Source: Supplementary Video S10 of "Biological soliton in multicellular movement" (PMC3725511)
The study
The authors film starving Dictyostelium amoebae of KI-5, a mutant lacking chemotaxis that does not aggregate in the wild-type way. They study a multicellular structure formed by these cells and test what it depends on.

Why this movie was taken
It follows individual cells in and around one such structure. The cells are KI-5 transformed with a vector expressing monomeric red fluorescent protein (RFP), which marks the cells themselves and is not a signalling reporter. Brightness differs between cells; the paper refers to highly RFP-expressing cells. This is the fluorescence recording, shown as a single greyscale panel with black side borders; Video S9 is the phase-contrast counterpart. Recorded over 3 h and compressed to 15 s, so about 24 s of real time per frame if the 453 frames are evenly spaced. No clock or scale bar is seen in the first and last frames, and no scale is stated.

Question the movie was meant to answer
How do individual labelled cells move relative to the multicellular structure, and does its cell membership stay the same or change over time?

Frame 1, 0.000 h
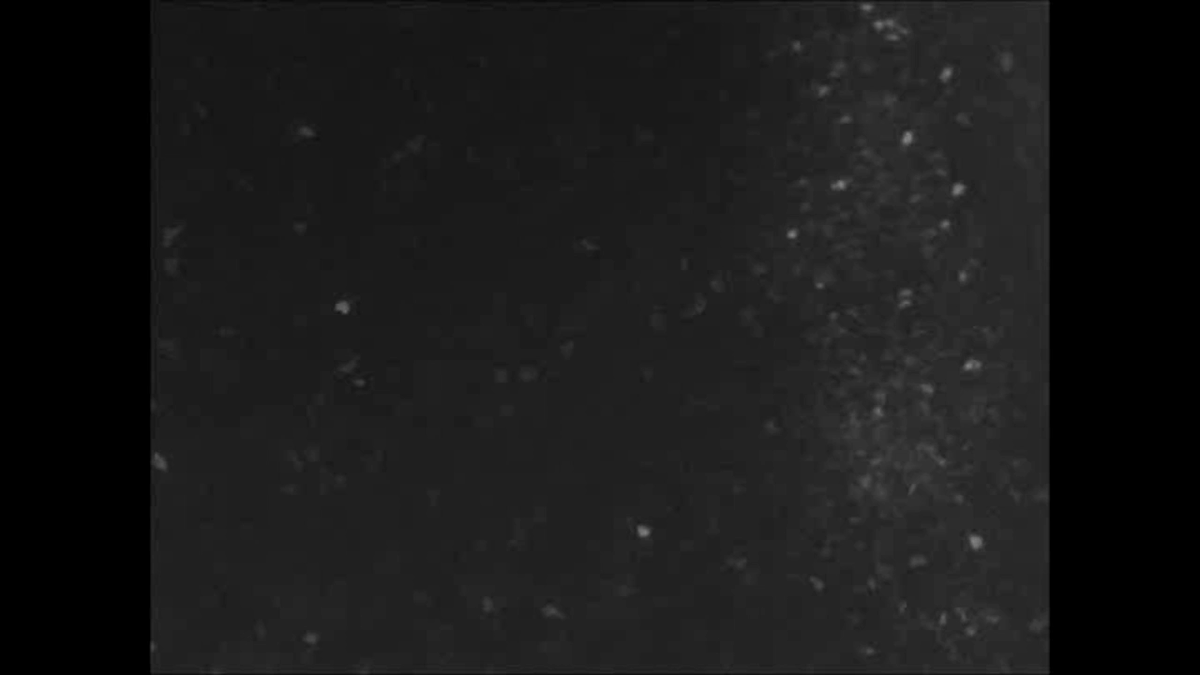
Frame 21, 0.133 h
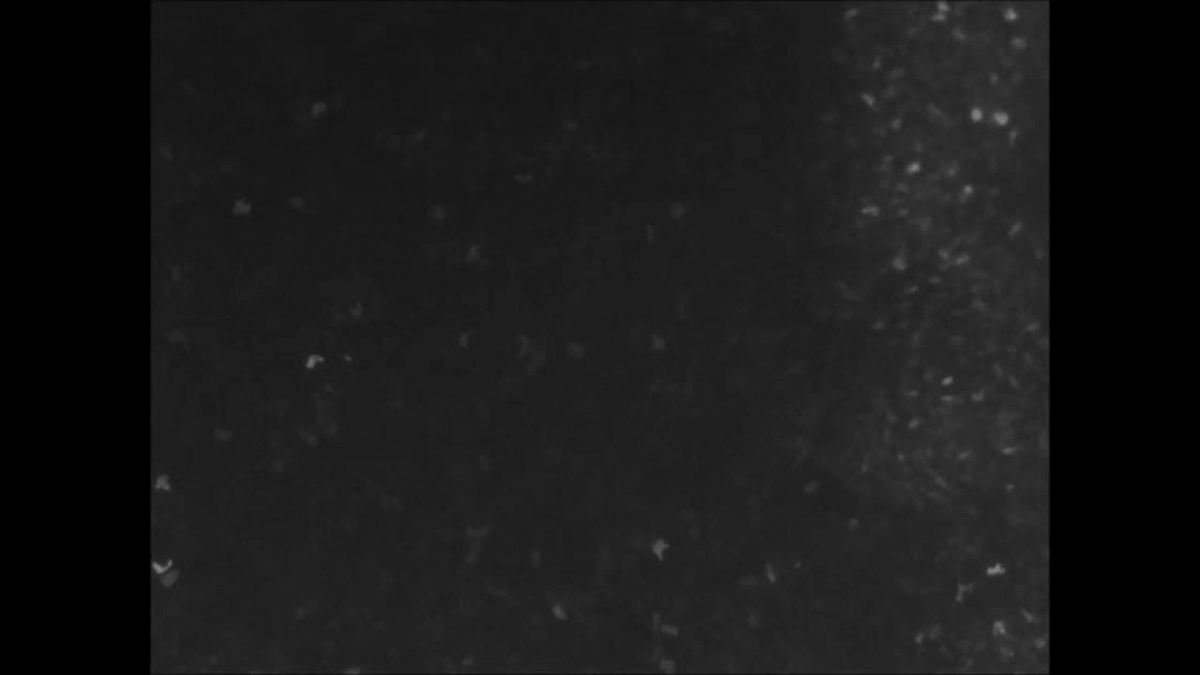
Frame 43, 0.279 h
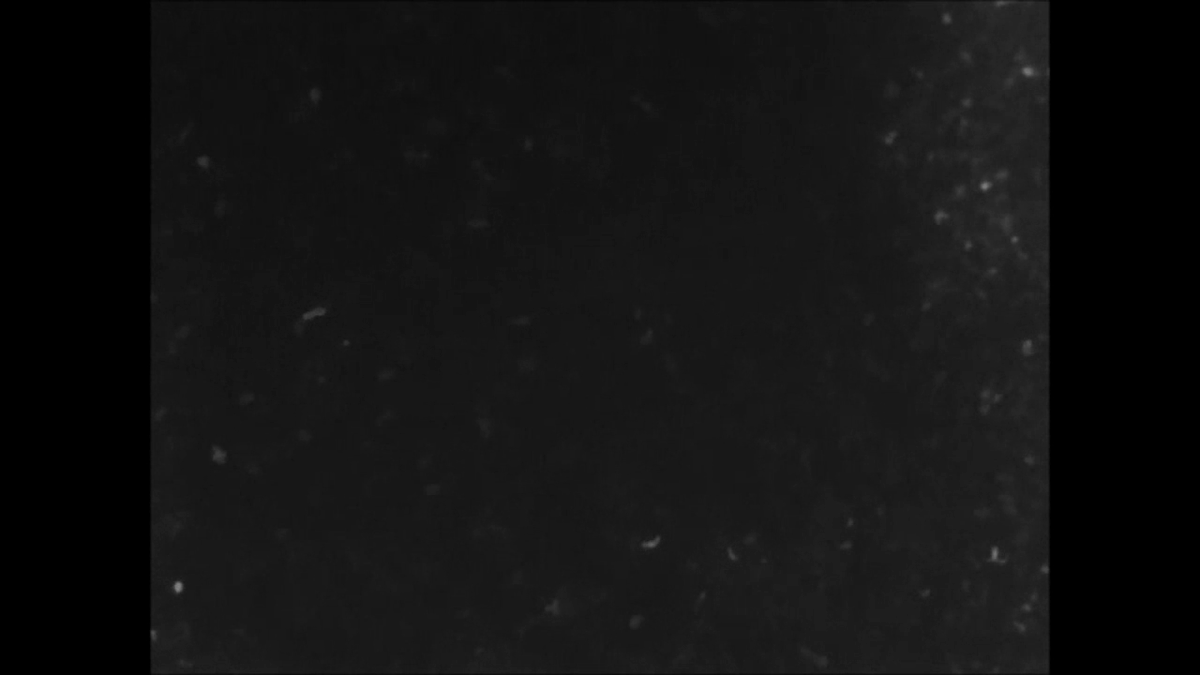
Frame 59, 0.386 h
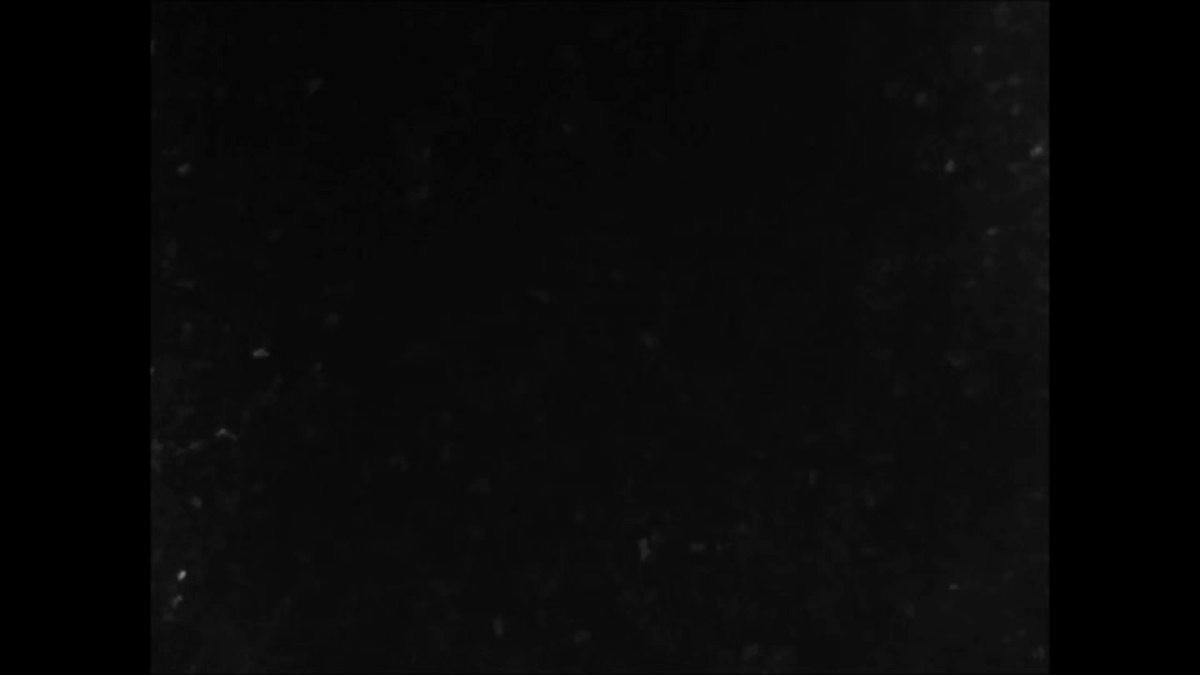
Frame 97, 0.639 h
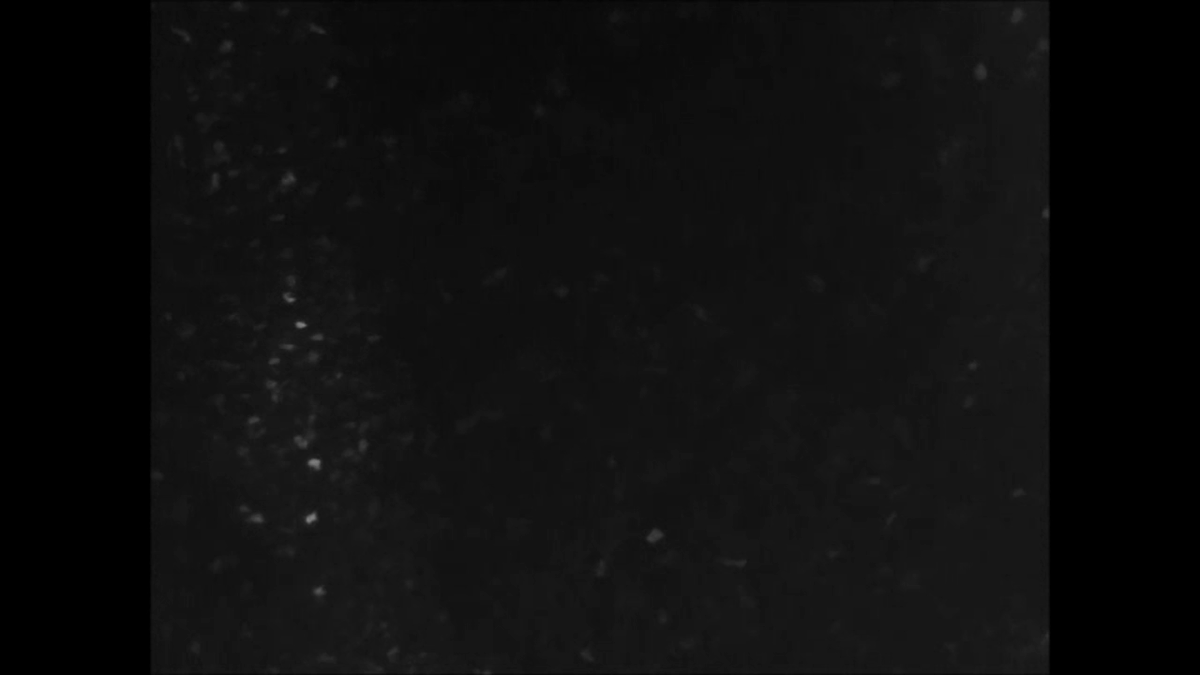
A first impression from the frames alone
A long-waiting cell is switched on by the band's arrival and then stays at its leading edge. What looks like one bright cell hovers within a few cell lengths from the first frame, just behind the first band, for about 0.9-1 h. After the second band reaches it, it crosses nearly half the field in about 0.5 h and leaves near the front. This is the mirror image of the shed cells. Because it starts in the first band's wake, it could itself be a cell that band left behind. If so, left-behind cells remain competent and one population is reused by successive bands. That origin is inference, since it was never seen inside the first band.

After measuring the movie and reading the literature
Passing band recruits a cell at its front
One wandering amoeba switches to straight, band-speed travel when a moving band of cells reaches it and then keeps near the band's front edge for about half an hour; a second, brightly labelled amoeba may have left one band and been picked up by the next, but that rests on a single cell.

The reader's central observation holds for the one cell named. A bright amoeba can be followed from frame 1 to frame 232 without a break; changing the search radius, tracking backward and inspecting crops all give the same cell. The movie contains one new image per minute.

For 55 min the cell crawls 333 px for a net 41 px. Once the second band's front reaches it, it covers 399 px, 45% of the field, in about 34 min, at 11.7 px/min against 11.9 for the front. In the phase-contrast counterpart S9 it sits at or in the leading halo. None of 18 ground tracks comes close over 33 min. It was never truly waiting, and it sped up somewhat before contact; the ground population did not.

How general is it? In S10, 8 of 15 overrun tracks travelled with the band, but only 5 of those 8 became straighter and 3 were already heading that way. In S13, 8 of 11 took the band's direction and 3 of 8 became straighter, with a poorly fitted front. So the band sets heading in many cells, while the dramatic switch is cleanest in this one. Contact alignment is the likely cause but is untested; pushing is not excluded. Holding the front edge is a minority behaviour: 2 of 8 recruits, while 6 slipped 20-111 px behind.

The proposed origin in the first band is not supported. In S9 that band's lower end lies just above the cell's row. The broader idea of reuse rests on one other cell out of 52 first-band tracks, the remainder having left the field or been lost. It leaves the first band's rear edge, wanders, and later runs rightward with the second band. Against it: the fluorescence front places the band 90 px behind at the start of that run, 1 of 85 ground tracks makes a similar run, and small search radii lose the cell. For it: in S9 the cell is at the leading rim and then inside the dense band. I put it at even odds.

The source paper already states that cells ahead move randomly and are incorporated, and that cells left behind resume random motion; its Fig 4 concerns collisions. Hayakawa et al. tracked KI cells before, inside and after a band and found the same switch and turnover. What is left is a well-tracked example, two front-holding recruits and one possible two-band cell. Tracking many released cells through several bands would settle the last point.

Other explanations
(1) Track swap. Main cell about 2%: five radii, reverse tracking and an isolated blob. Reuse cell about 25%: two small radii lose it.
(2) Drift or bulk flow. Under 3%: other ground cells stay put in the same frames (tracks 123, 293) and the S9 ground pattern does not translate.
(3) A chance straight run. Main cell under 3% (0 of 18 ground tracks). Reuse cell about 15%: 1 of 85 ground tracks matches it and its run began ahead of the fluorescence front, though at the phase rim.
(4) Pushing by the dense band rather than crawling. About 15%: changing elongated shapes fit crawling without excluding it; the paper says 'incorporated passively'.
(5) A signal ahead of contact. About 5%: this cell sped up early, but the population does not.
(6) A distinct front-rider state. About 10%: 2 of 8 kept the front; a spread in cell speed explains it.

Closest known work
Nearest: PMC7213982 (Hayakawa et al., eLife 2020, results opened). A KI mutant lacking chemotaxis; 35 bead-labelled tracks show random motion outside and persistent motion inside the band, MSD before, inside and after, 0.30 versus 0.38 um/s, cells entering at the front and leaving at the back, crossing in about 1120 s. Same: heading switch and turnover. Differs: there bands outrun cells, whereas 2 of 8 recruits here kept the front. No two-band cell in the passages read.
PMC3725511 (source, opened): same recruitment and release, counted rather than tracked.
PMC13710842 (Nat Commun 2026, passages opened): bands in its model recruit at the leading and release at the trailing edge. No experimental two-band cell in the passages read.
Left as new: two front-holding recruits and one possible two-band cell. One search on re-entry found nothing relevant.

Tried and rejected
Went against the reading: first-band origin of this cell; population speed-up before contact, not found; straightness gain in S13, only 3 of 8; the two-band cell's run began ahead of the fluorescence front; 1 of 85 ground tracks makes a comparable 14-min run. Corrected from my first draft: the two-band cell's '+187 px with the band' in 35 min included time after it had dropped out; inside the band it moved +76 px in 18 min. Rejected two-band candidates: track 268 (jumps after contact) and the cell from (702,370), which merges with another track. A strict S13 switch detector found none, but it was not validated on the S10 case, so its null carries no weight. An S9 texture measure of the front at the two-band cell gave no sharp edge, so the phase statement there is by eye. S10 overrun tracks are fragments, some with likely swaps inside the band.

